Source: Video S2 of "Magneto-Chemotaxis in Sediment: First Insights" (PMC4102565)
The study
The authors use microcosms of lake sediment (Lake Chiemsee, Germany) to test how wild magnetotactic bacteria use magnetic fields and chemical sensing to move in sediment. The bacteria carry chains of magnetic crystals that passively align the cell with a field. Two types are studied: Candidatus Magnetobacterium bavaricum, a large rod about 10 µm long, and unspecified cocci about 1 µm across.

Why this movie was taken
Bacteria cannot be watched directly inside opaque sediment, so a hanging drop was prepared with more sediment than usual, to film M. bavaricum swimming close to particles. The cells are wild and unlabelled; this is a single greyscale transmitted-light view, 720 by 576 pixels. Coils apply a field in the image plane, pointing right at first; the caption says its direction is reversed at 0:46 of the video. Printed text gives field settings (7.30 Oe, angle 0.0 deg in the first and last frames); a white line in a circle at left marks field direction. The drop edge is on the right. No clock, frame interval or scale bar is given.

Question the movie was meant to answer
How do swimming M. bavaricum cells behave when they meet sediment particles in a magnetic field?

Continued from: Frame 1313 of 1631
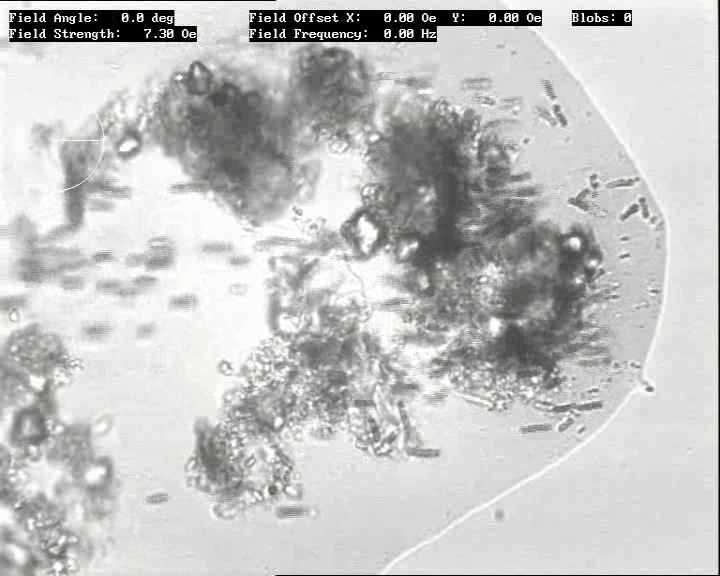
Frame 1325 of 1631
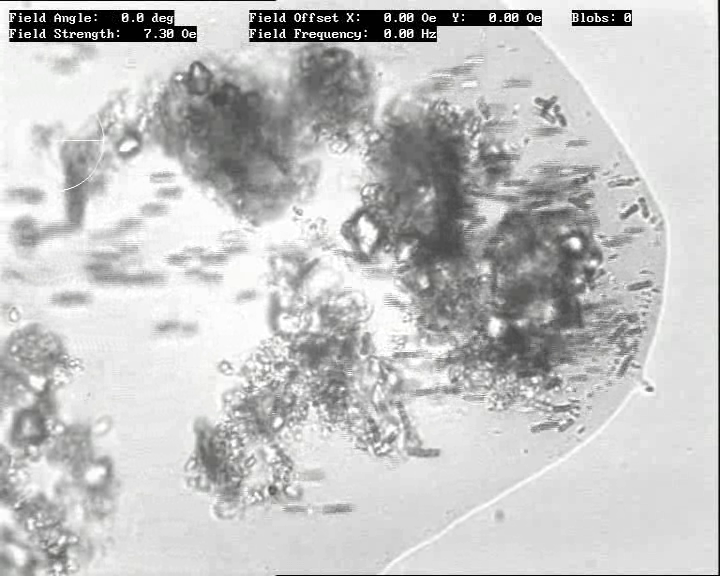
The jam is emptying into the water in front of the meniscus as torque and flagella carry freed rods forward. In the recess between the facing aggregate and its large grains, the dark wedge thins from the inside out, reopening bright water while the grains stay put. Much of that wedge was therefore cells, as I suspected. The band on the aggregate behind it hardly lightens and may be mainly sediment. Lower-flank rods, with the shorter path, have nearly regained the meniscus within 12 frames (about 0.5 s at 25 frames per second).

Beyond the sediment, the outbound stream has also turned back: several blurred rods keep their spacing while shifting about two body lengths toward the gaps, roughly 40 µm/s. They show no sign of losing speed after the turn.

Not every cell joins. The rod at the lower aggregate's corner, held there since the outward rush about five seconds ago, stays aligned but stationary, so it is stuck rather than merely blocked. The upper stragglers gather into a clump without travelling, and the rods streaming from the wedge reach a second clump near the edge, which barely shifts.

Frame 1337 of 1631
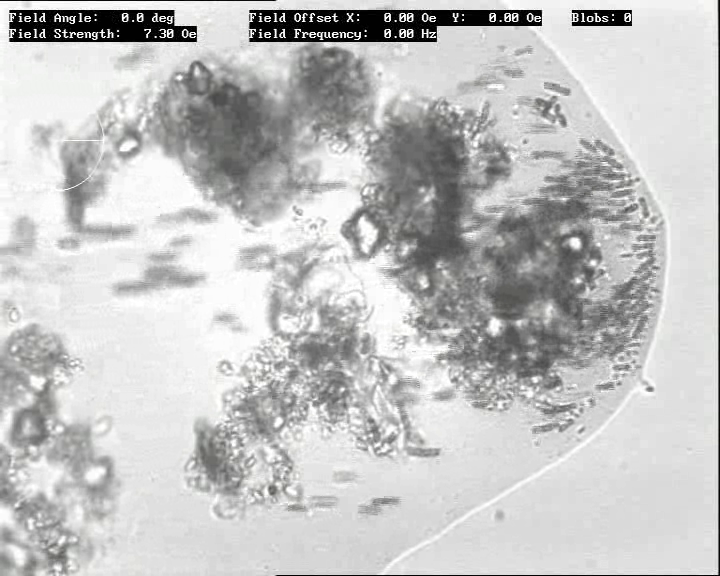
The population is rebuilding its magnetic trap at the meniscus. Within 12 frames (about 0.5 s at 25 frames per second), scattered arrivals become a front rank, many rods meeting the edge nearly end-on, with streams still feeding in from the wedge above and the lower flank. These leave a thinly populated pocket in front of the facing aggregate's bright grains. This probably reflects the sediment's shelter: torque fixes each cell's axis, so cells emerging around the obstacle swim nearly parallel and do not fill in behind it. Little of the crowd lingered at the grains.

Beyond the sediment, returning rods cover about two body lengths (roughly 40-45 µm/s), and one slides past the dark arm's tip without stopping. Those nearest the sediment reach the rear aggregate's margin or the gap and become hard to follow, so passing over, entering or stopping remains unresolved.

The rod at the lower aggregate is still stuck, while others pass below it. The upper clump stays put, and a free rod swims up beside it.

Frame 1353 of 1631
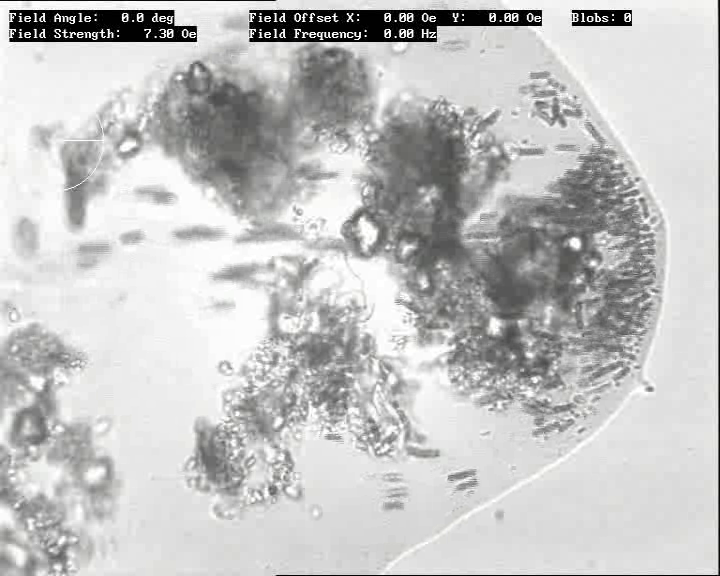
The meniscus trap is filling again. Rods already at the edge stay pinned by torque and thrust, so later arrivals stack behind them and the crowd thickens backward toward the sediment. It is densest above, below the stream from the wedge, whose recess is now much clearer. The pocket before the facing aggregate's grains has also partly filled, so the shelter I proposed was only brief, or simply marked an unfinished crowd.

Beyond the sediment, blurred rods file into the gap between aggregates, one covering about three in-focus body lengths in 16 frames (very roughly 45-50 µm/s at 25 frames per second). Another passes the rear aggregate's tip without stopping. An overlapping group slows slightly and separates at the lower aggregate's margin, perhaps on contact, though depth is unclear. Below the sediment, rods swim past freely.

The upper clump gains neighbours as arrivals stop near it. Other rods lie along the sloping meniscus, where oblique thrust probably slides them toward the main crowd. The rod at the lower aggregate remains stuck.

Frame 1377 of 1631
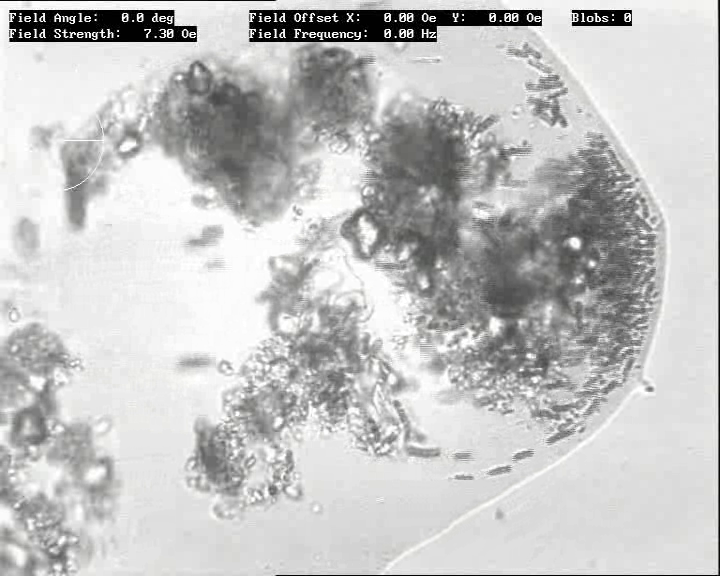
The population is completing its return to the meniscus as the last of the outbound stream swims back. Cells now fill much of the former pocket, and individual rods are lost in a dark mass along the facing aggregate's front. Torque and thrust probably keep packing later arrivals behind an edge that is already occupied. Hazy bands sweep through the recess and come and go, so late cells and stirred soft sediment cannot be told apart there.

Beyond the sediment, the open water has largely emptied, and one returning rod is caught. It swims in along the field at a steady pace, runs its leading end into the rear aggregate's margin and stops, still lying along the field, as expected of a cell pressed against a grain. Another late rod advances toward the lower aggregate at about 40-45 µm/s (at 25 frames per second). In the gap, some rods reach the facing aggregate's rear margin, one turning oblique, which suggests guidance by the grains.

Below, two free-swimming groups have strung into a file tilted parallel to the sloping meniscus. This supports oblique sliding; the curved drop surface probably steers them about a body length short of the visible edge. Above, rods collect along the meniscus beside the stalled clump. The rod at the lower aggregate remains stuck.

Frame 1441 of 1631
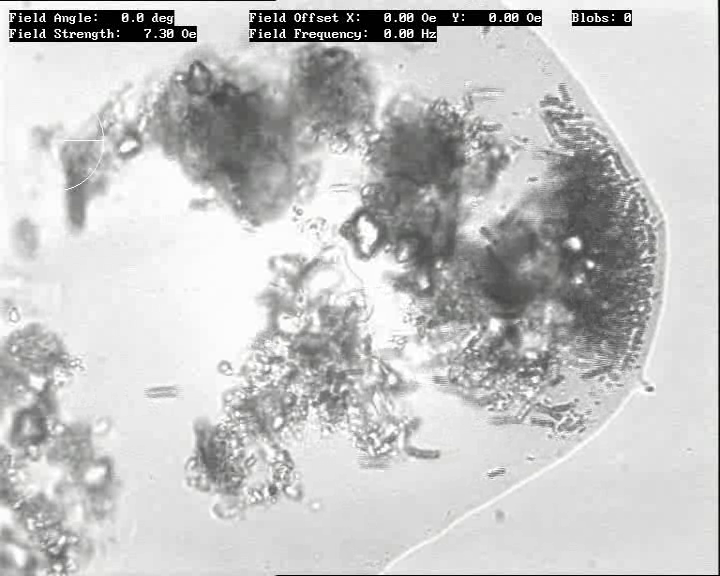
The population is condensing back toward the most forward part of the meniscus, where the edge stands square to the field. Over about 2.6 s (at 25 frames per second), rods slide in from both flanks: the lower file joins and the lower tip draws upward, while rods trailing along the upper edge descend to the stalled clump, which now connects with the crowd. This strengthens my oblique-sliding reading. The front rank again looks mostly short, perhaps tipped out of plane by crowding.

The haze in the recess gives way to clear water as the crowd darkens, so much of it was probably late cells rather than sediment. A short oblique rod stays at the aggregate's margin for over a second, probably lodged there, and the rod that ran into the rear aggregate is still pressed against it after about three seconds.

The outbound stream was not finished, as I implied: single rods still cross the open water toward the grains. One small rod below, about half the length of *M. bavaricum* and perhaps another species, shuttles back and forth and gains ground far more slowly than free swimmers. A tangle at the lower tip stays out of line, probably cells caught on one another or the edge.

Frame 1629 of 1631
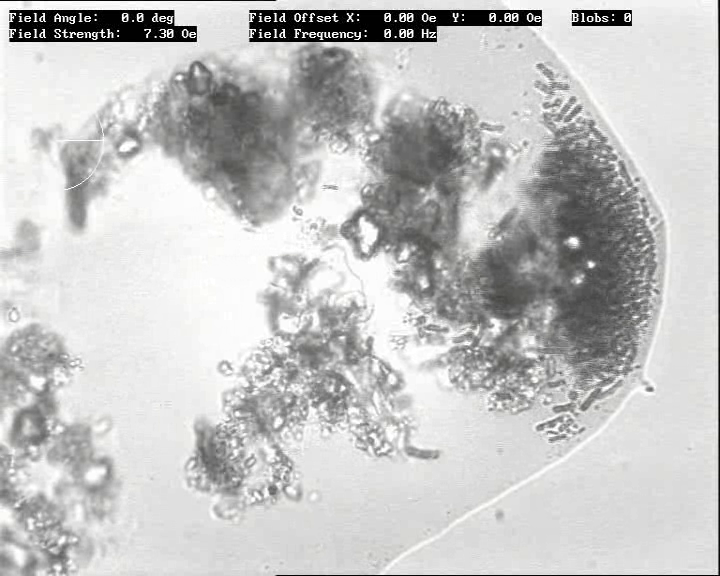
The population has returned to its magnetic trap and holds there for about 7.5 s (at 25 frames per second), nearly restoring the state before the reversal. Torque and flagellar thrust pin the dense crowd at the meniscus, while rods at both tips keep regrouping and stray cells near the upper edge come and go. Late rods still cross the open water, so the return has a long tail, probably cells that had travelled farther or were delayed by grains.

One delayed cell shows how a trap can end. The rod pressed against the rear aggregate for about nine seconds slowly pivots until it stands oblique to the field, then slips off the grain, swings back into line, slides along the aggregate's underside and leaves past its tip. Its flagella had therefore kept working throughout.

The sediment keeps a few others. A rod in the gap behind the facing aggregate stays in place, roughly along the field, for about 5 s, as expected if a grain blocks it. The short oblique rod in the recess persists for nearly 4 s, changing tilt without escaping; afterwards its identity is unclear. The rods at the lower aggregate's corner and lower margin remain stuck.

Grains thus delay many cells but hold few, while field direction decides where the population gathers. Oxygen's role remains unresolved.

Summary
Wild *M. bavaricum* cells are steered by torque on their magnetite chains and driven by flagella, so field direction sets where they gather. Times assume 25 frames per second, which matches the caption's 0:46 for the reversal; the recording is cut near frames 387, 657 and 1053. Until 46 s, the 7.30 Oe field held hundreds of rods at the meniscus, where they kept tilting, changing places and making short excursions backward. After the reversal, rear cells reached the sediment in under a second, and most of the front rank had left by frame 1229 (49 s). Many packed against the facing aggregate, while others passed around it or through gaps and crossed open water at about 40-45 µm/s. The field returned to 0 degrees at about 52 s. Blocked cells turned and left within half a second, and a new front rank stood at the meniscus by frame 1337 (53.5 s). The crowd was nearly restored by 65 s, with a few rods still held at grains. Large grains stayed put, which argues against bulk flow.

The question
The movie shows several outcomes when cells meet sediment. Some back off and retry: three single rods reach the grains, retreat 3-6 body lengths against the field at about half speed, then swim forward again (frames 75-208, 180-270, 950-1035), and the first then enters the gap. Many are blocked but stay motile: rods pack against the facing aggregate (1193-1296) without clear retreat, and leave when the field returns (1306-1337). Some are deflected: one threads a slot obliquely and realigns once clear (1209-1229). Some are held for seconds: one stays pressed on the rear aggregate from 1362 to about 1590, then slips off and swims on. A few do not leave: two rods struck the lower aggregate at about 1201 and 1207 and are still there at the end. Many contacts stay unresolved, because cells at other depths overlap the grains and cannot be followed inside aggregates. The movie does not separate oxygen's influence at grains from magnetic steering.

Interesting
1. Single cells back off from grains, but the packed jam does not visibly retreat. The caption of the study's Video S3 likewise links frequent in-field reversals to sediment and not to pure water. Touch or local chemistry may trigger a flagellar reversal, while in a jam neighbours may block the way out. I am confident of the three retreats, less of the trigger. Microfluidic channels that mimic sediment gave the highest throughput of magnetotactic bacteria at physiological fields (PMC12045620), so repeating this at Earth-strength field, under controlled oxygen and with labelled flagella, would show whether reversals rescue more cells there.

2. Surfaces can redirect cells against the torque. A slot turned one rod off the field axis, grains swung others steeply across it, and the sloping meniscus apparently guided files toward its most forward part. This could help cells leave dead ends in pores. I am fairly confident of the sliding, but the slot rests on one clear case. Channels at set angles, across field strengths, would show when walls win.

3. A few rods are held at one end. The rod at the lower aggregate's corner stays for about 17 s, pivots, and does not turn when the field flips, while the rear-aggregate rod frees itself after about nine seconds. Adhesion, wedging or lost motility could each explain the lasting cases. The persistence is clear; the cause is a guess. Rotating the field while imaging flagella and cell-surface polymers would separate them.

